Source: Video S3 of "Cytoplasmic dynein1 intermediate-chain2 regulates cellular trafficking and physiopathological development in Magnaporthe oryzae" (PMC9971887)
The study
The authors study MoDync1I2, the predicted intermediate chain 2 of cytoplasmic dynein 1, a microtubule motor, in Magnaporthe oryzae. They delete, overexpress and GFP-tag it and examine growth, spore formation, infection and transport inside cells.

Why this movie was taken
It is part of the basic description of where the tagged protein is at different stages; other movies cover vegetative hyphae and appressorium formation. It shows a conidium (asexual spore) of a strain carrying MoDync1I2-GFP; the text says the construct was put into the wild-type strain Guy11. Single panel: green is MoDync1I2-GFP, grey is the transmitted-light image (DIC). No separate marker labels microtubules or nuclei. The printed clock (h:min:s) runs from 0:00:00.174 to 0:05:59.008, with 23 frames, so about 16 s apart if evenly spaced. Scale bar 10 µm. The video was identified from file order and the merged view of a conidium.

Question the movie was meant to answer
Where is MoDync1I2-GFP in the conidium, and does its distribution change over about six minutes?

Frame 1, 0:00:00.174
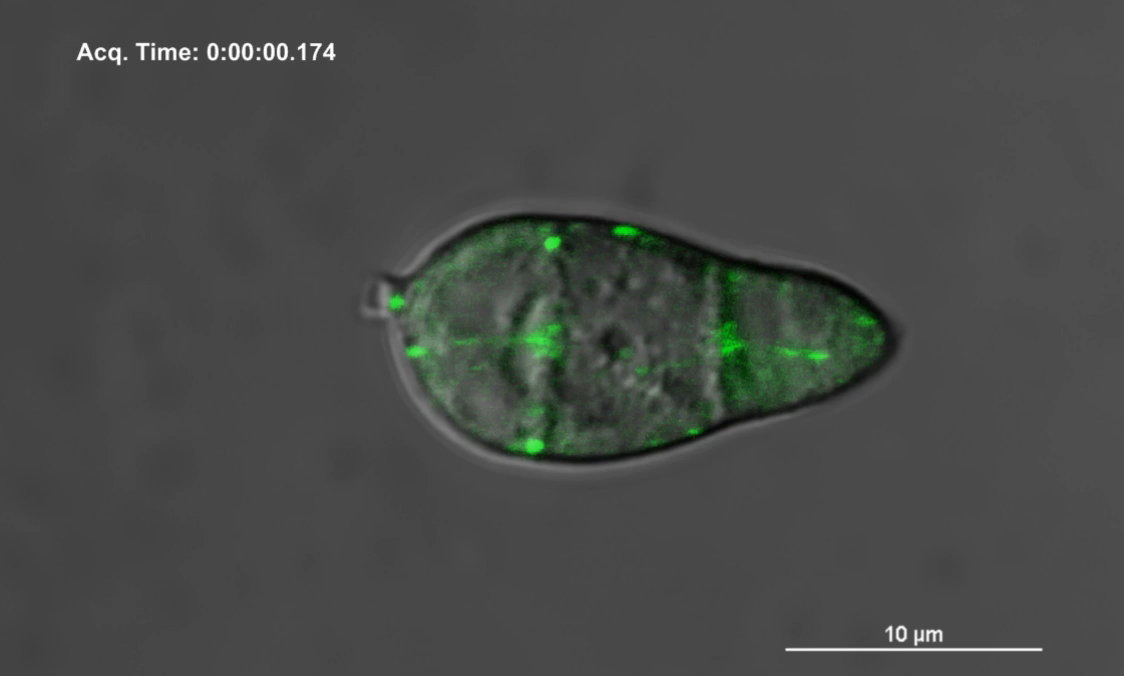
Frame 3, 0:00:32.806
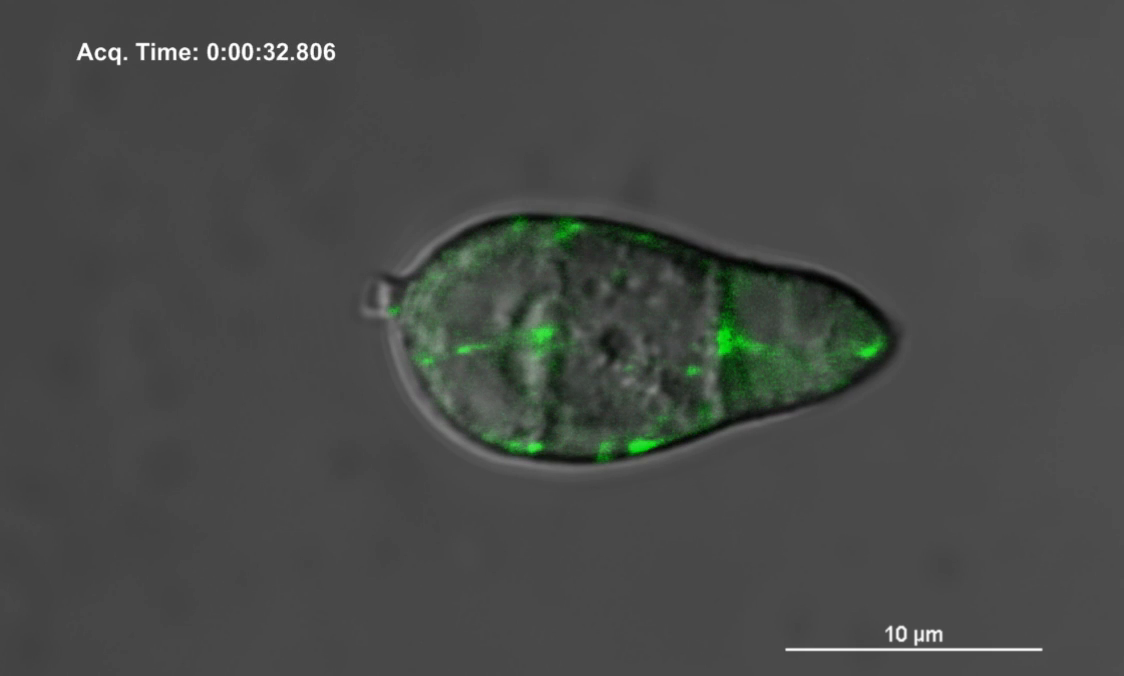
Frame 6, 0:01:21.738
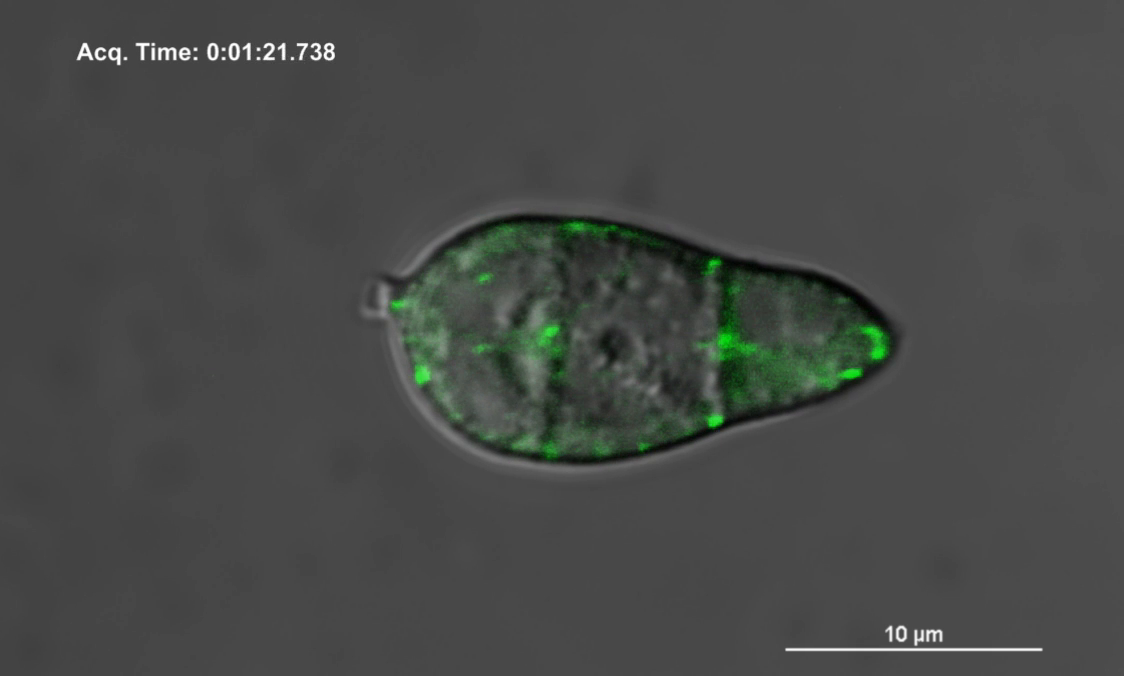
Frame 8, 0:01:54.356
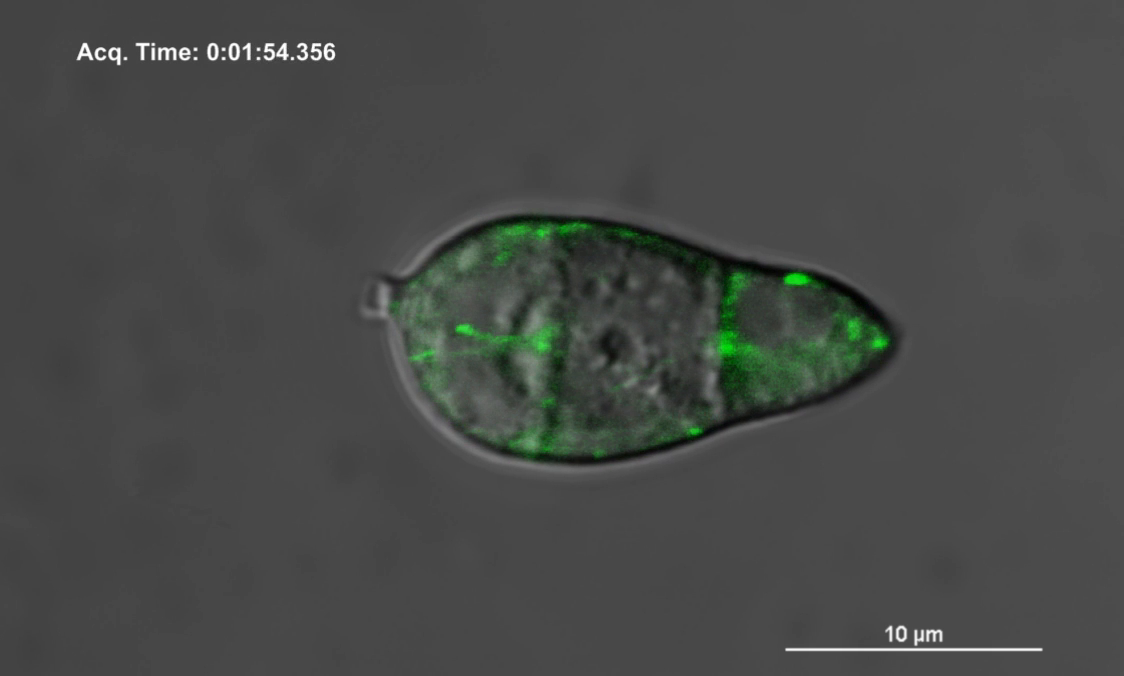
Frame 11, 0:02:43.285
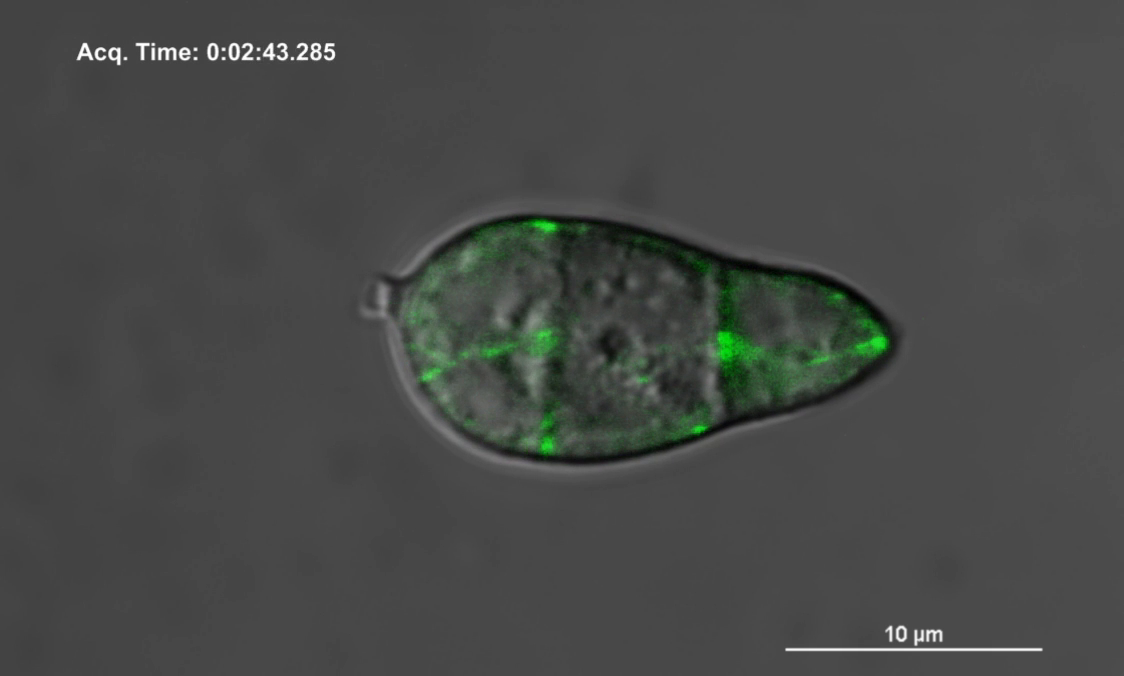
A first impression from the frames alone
Septal dynein pools are mirror-asymmetric, facing the two end cells. Seen: the apical-septum pool sits mainly on its apical-cell face and the basal-septum pool mainly on its basal-cell face, for most of the movie. The longest lines also run into the end cells. Inference: septum-associated microtubule organising centres, or pore plugs, may be polarised away from the middle cell. If each end cell has a septal organiser and the middle cell a weaker one, the three cells would differ in their capacity for transport. DIC shear can shift the apparent septum relative to the fluorescence, so the exact face is uncertain.

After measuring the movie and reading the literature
Spore dynein pools: mirror asymmetry does not hold
In one rice blast spore a tagged dynein subunit gathers at the middle of both cross-walls, but only the pool at the tip-side wall sits clearly to one side, so the claimed mirror pattern, seen in none of the two spores measured, is not supported.

The test the claim most needs, a fluorescent septum marker in spores lying in opposite orientations, cannot be run here. What can be measured is one resting spore with two septa (23 frames), and the apical septum of one germinated spore.

A rice blast conidium is a row of three cells divided by two septa. The first reader proposed that dynein pools at the septa face outward, toward both end cells, and that the longest lines run into those cells.

The pools exist. MoDync1I2-GFP is concentrated at the centre of both septa in this spore, also in its GFP-only version. Lines run mainly into the end cells.

The mirror arrangement fails at one of the two septa. Against the bright/dark crossing in DIC, the apical pool lies about 300 nm into the apical cell in 23/23 frames, and this survives fitting (270 nm). The basal pool appears 100 nm outward in 20/23 frames. But the middle cell is nearly empty of diffuse GFP, which tilts any centroid outward: a simulated, exactly centred pool acquires 2.1 of the 2.6 px observed. Fits leave 42 nm, outward in 16/23 frames and inward in 7/23. A slight lean remains possible. Comparing GFP with the outer walls suggests GFP may be 2.0-7.5 px too far left relative to DIC, though DIC shading could mimic this. That is as large as or larger than the basal offset, so the basal face cannot be determined; taken literally it would move that pool to the middle-cell side.

The second spore has no sharp central pools, and beside its apical septum GFP is brighter on the middle-cell side in 22/23 frames (21/23 in GFP-only), where its cytoplasm lies. A few rows at the top of that septum are the other way. Being at another stage, it is a weak test, but the outward pattern repeats in 0 of 1 independent spore.

Few lines in the middle cell do not show a weaker organiser: little GFP is there to reveal them, in a single plane. Pores, microtubules, organisers and transport capacity are all untested.

The paper passages read mention cytoplasm and plus ends, not septal pools; Fig. 2B shows another spore without an obvious central pool. The nearest paper opened puts a kinase on both sides of septal pores in these conidia, and septal organisers are known in Aspergillus.

Verdict: septal pools real; mirror asymmetry mostly unequal cytoplasm plus an indirect reference. A one-sided apical pool in this single spore remains possible and unexplained by background.

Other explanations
1. A one-sided pool at the apical septum only, basal pool centred (about 20%). For: 23/23 frames, 270 nm after fitting. Against: one spore, one orientation, no wall marker; the DIC crossing can shift if cells beside the wall differ optically.
2. Registration error, with both pools displaced the same way, toward the tip (about 6%). For: outer-wall comparison (2.0-7.5 px). Against: that comparison is confounded by DIC shadow and wall thickness.
3. Mirror-polarised septal organisers facing both end cells (about 4%). For: stronger lines in both end cells; raw basal centroid outward in 20/23 frames. Against: fitted basal offset 42 nm and of changing sign; second spore opposite at the apical septum; middle cell too GFP-poor to show lines.
Drift, saturation and repeated frames do not explain the pools: drift corrected; GFP-only saturated fraction 0.0003; successive frames all differ and total green falls by about a quarter.

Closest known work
Nearest opened: PMC6478894 (passages): M. oryzae CK2 GFP fusions localise to BOTH sides of septal pores in hyphae and conidia. Same: septal-pore pools in conidia of this fungus. Differs: a kinase, two-sided, no lines. Left as new: only dynein at the septal centre, and a one-sided apical pool in one spore.
PMC10823093 (passages): states the Aspergillus nidulans septal pore is a microtubule organising centre. Differs: Neurospora proteomics, no dynein, no sidedness.
PMC5711018 (passages): A. nidulans septal pore proteins; background.
PMC10932144 (passages): M. oryzae Mal3 and microtubules; passages returned do not describe septal organisers in conidia.
PMC5656841 (abstract only): about three Woronin bodies on each side of a septum, two-sided.
Lead from memory only: a paper on septum-associated microtubule organising centres in M. oryzae conidia; not found in searches, so untested.

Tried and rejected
Merge-only measurement: green is display-scaled by DIC brightness. Raw end-side fraction as sole evidence: biased by the dark middle cell; replaced by fit plus centred-pool simulation. Straight-line fit to the flanking basal septum: 544.9 but 8 px scatter. My first by-eye registration estimate of 1-2 px: replaced by the measured 2.0-7.5 px. Automatic S5 septum tracking failed below y 366; replaced by a straight line with ±8 px sensitivity. Hyphal septum in S1/S2: transient edge signals, by eye only. Registration correction was not applied to headline numbers because its cause is uncertain.

